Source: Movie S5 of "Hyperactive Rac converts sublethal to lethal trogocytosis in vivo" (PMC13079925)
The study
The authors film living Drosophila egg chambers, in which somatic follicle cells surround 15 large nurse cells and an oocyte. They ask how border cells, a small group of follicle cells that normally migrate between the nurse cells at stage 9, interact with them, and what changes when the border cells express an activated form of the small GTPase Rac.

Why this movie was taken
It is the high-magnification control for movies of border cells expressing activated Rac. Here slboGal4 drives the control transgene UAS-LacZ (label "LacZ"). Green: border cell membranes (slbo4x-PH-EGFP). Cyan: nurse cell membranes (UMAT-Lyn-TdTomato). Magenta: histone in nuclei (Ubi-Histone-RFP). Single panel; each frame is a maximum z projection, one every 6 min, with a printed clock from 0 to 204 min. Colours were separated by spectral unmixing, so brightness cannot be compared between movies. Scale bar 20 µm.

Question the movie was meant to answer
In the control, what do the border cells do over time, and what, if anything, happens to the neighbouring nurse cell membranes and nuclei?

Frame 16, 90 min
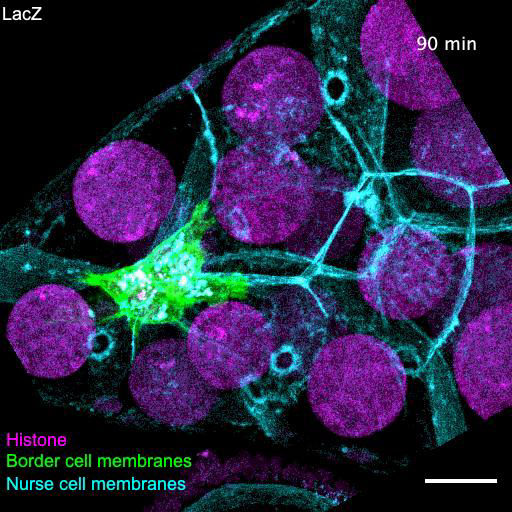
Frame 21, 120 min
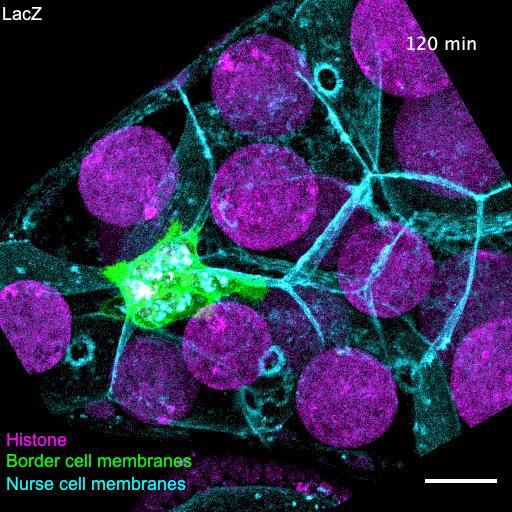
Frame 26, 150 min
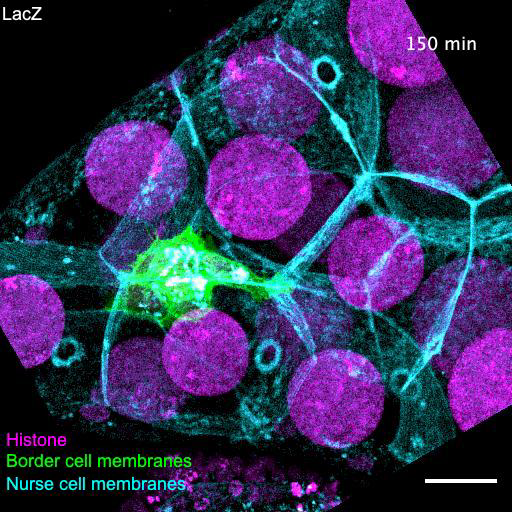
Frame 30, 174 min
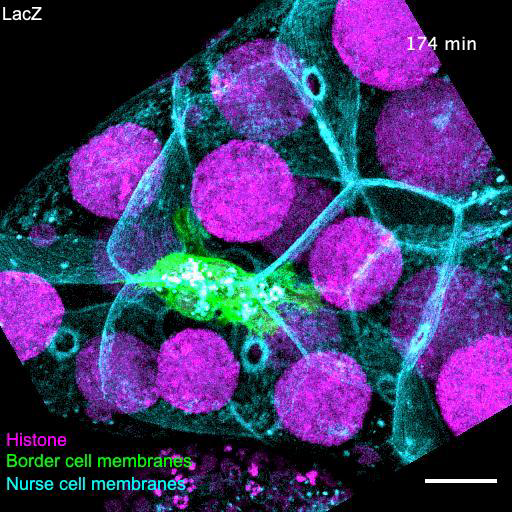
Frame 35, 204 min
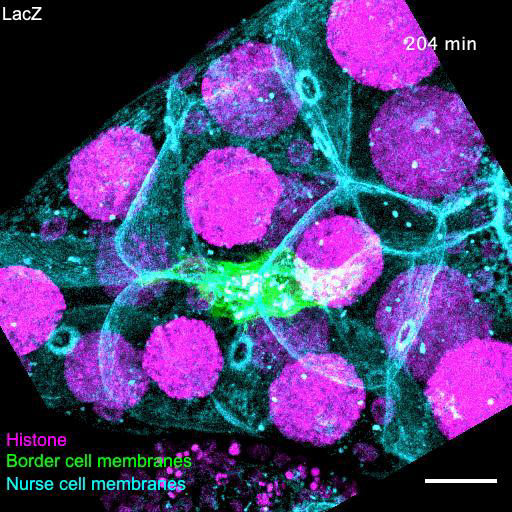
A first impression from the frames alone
An unbroken nurse cell border seems to span the cluster, so 'closure behind' may be a border being uncovered. Seen: from about 144 to 180 min a nearly straight Lyn-TdTomato line crosses the cluster in projection, joining the vertex behind it to the junction ahead. The line later appears free at the rear as the cluster moves on. Inference: the nurse cells above or below the cluster may never have parted. The border cells would then tunnel beside a persisting interface, and the lengthening border in my notes would be existing membrane uncovered rather than resealed. This competes directly with the closure reading and changes how the cluster is thought to make space.

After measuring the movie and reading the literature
Border line over migrating cells is projection overlap
A nurse cell border appears to run straight across the migrating border cells in two flattened control movies, but in the one control filmed as a single optical slice the nurse cells part around the cluster and touch again behind it, so the line probably lies above or below the cells.

Border cells crawl between nurse cells far larger than themselves. The first reader saw a nurse cell border that seemed to pass straight across the cluster and asked whether the nurse cells had ever parted. The test that would settle this, optical slices of this egg chamber, cannot be run, because only the maximum projection is published.

The line itself is there. In Movie S5 a thin membrane line joins the vertex behind the cluster to the junction ahead. It exceeds displaced curves in 8 of 11 frames scored; frames 27, 28 and 35 fail and two more pass barely. 'Unbroken' is therefore not shown, though bright puncta could hide a real line. The span shortens by about a fifth, so it is not a fixed rail. In the one other projection, S3, a line crosses the cluster at frames 9-12 and then emerges behind it.

Movie S1, one egg chamber in a single slice, gives the missing view. Membrane runs round the cluster and nothing crosses it. In 11 of 11 frames the strongest continuous path through the cluster reached 0-5, while inserted synthetic borders reached 7-47; the margin is thinnest late, as the signal fades. After correction for in-plane tissue movement, a single border comes to lie where the cluster had been: 0 µm at 18 min, 25 µm at 42 min, 39 µm at 66 min. At that depth the nurse cells part and meet again. Movement in z is not excluded.

The views fit together simply. A nurse cell interface is a deep sheet; the cluster opens part of it, the rest stays joined above or below, and projection superimposes that rest on the cluster (inference, about 80%). Persistence and closure need not compete. The claim that nurse cells never part fails in the one slice movie and is untested in S5. An unrelated border at another depth remains possible (about 12%). No mechanism was tested.

The useful caution is about method: in a projection, the length of border behind the cluster cannot by itself measure resealing.

The source paper says border cells move between nurse cells. Its slices in Figs 1D' and 2H-I' show clusters enclosed by nurse cell membrane, while Fig. 3C stops before this window. I found no discussion of the line. The nearest paper I opened, PMC10335704, already describes unzipping of nurse cell junctures; the primary topography paper could not be opened. What is left as new is small and follows from geometry, so I score it low.

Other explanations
A. Nurse cells never part at any depth and the cluster tunnels beside a persisting interface (reader's strong form). For: the line in S5 and S3. Against: S1 (1 of 1 slice movie) shows the border split and rejoined; Figs 1D' and 2H-I' slices show membrane round the cluster and no through-border. Fails as a general rule; untested in S5. About 4%.
B. The cluster runs along one edge of an interface, at a multi-cell juncture, and only a strip is unzipped. For: the central path along junctures in PMC10335704. This is a special form of the best explanation and cannot be separated here. Its share is inside the 80%.
C. The line is another nurse cell pair's border at a different depth. For: several borders overlap in both projections, and depth is unknown. Against: it meets both vertices and continues as the free rear line (by eye). About 12%.
D. Display, unmixing or compression artefact. Against: 8 of 11 S5 frames and 4 of 4 crossing S3 frames exceed nulls; the same line continues outside the cluster in the green channel. For: f27, f28 and f35 fail and compression blocks are visible. About 4%.

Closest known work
Nearest opened: PMC10335704 (passages). It says border cells migrate where several nurse cells meet because the energy cost of unzipping these junctures is most favourable, citing its reference 25. Same: nurse cell contacts open locally for the cluster. Left over here: the re-forming contact in one slice and the remaining border seen over the cluster in projection; neither was found in the passages read, and both follow from ordinary geometry.
PMC8547955 (opened, passages): active myosin on nurse cell membranes in front, behind and beside the cluster, with push and counter-push. Same: nurse cells respond around the cluster. Differs: no border persistence.
PMC4395426 (opened, passages) and PMC13128136 (opened, passages): models of a cluster moving between malleable nurse cells or through the spaces between them.
PMC8103818 (tissue topography) and PMC4839456: tried, not in the open collection, contents unchecked.

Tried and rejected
Minimal-path ridge fraction in S5: nulls scored 0.7-1.0, uninformative. Straight-line threshold fraction in S1: inflated by puncta, replaced by the bottleneck test with inserted borders. First tracing of rear border length in S1 (31 to 241 px) failed at frame 5 and was not drift-corrected; replaced by a check. S1 frames 27-31 left out because the cluster leaves the field or segments badly. S3 frames 13-14 only about 65% under green, so read as the line emerging.

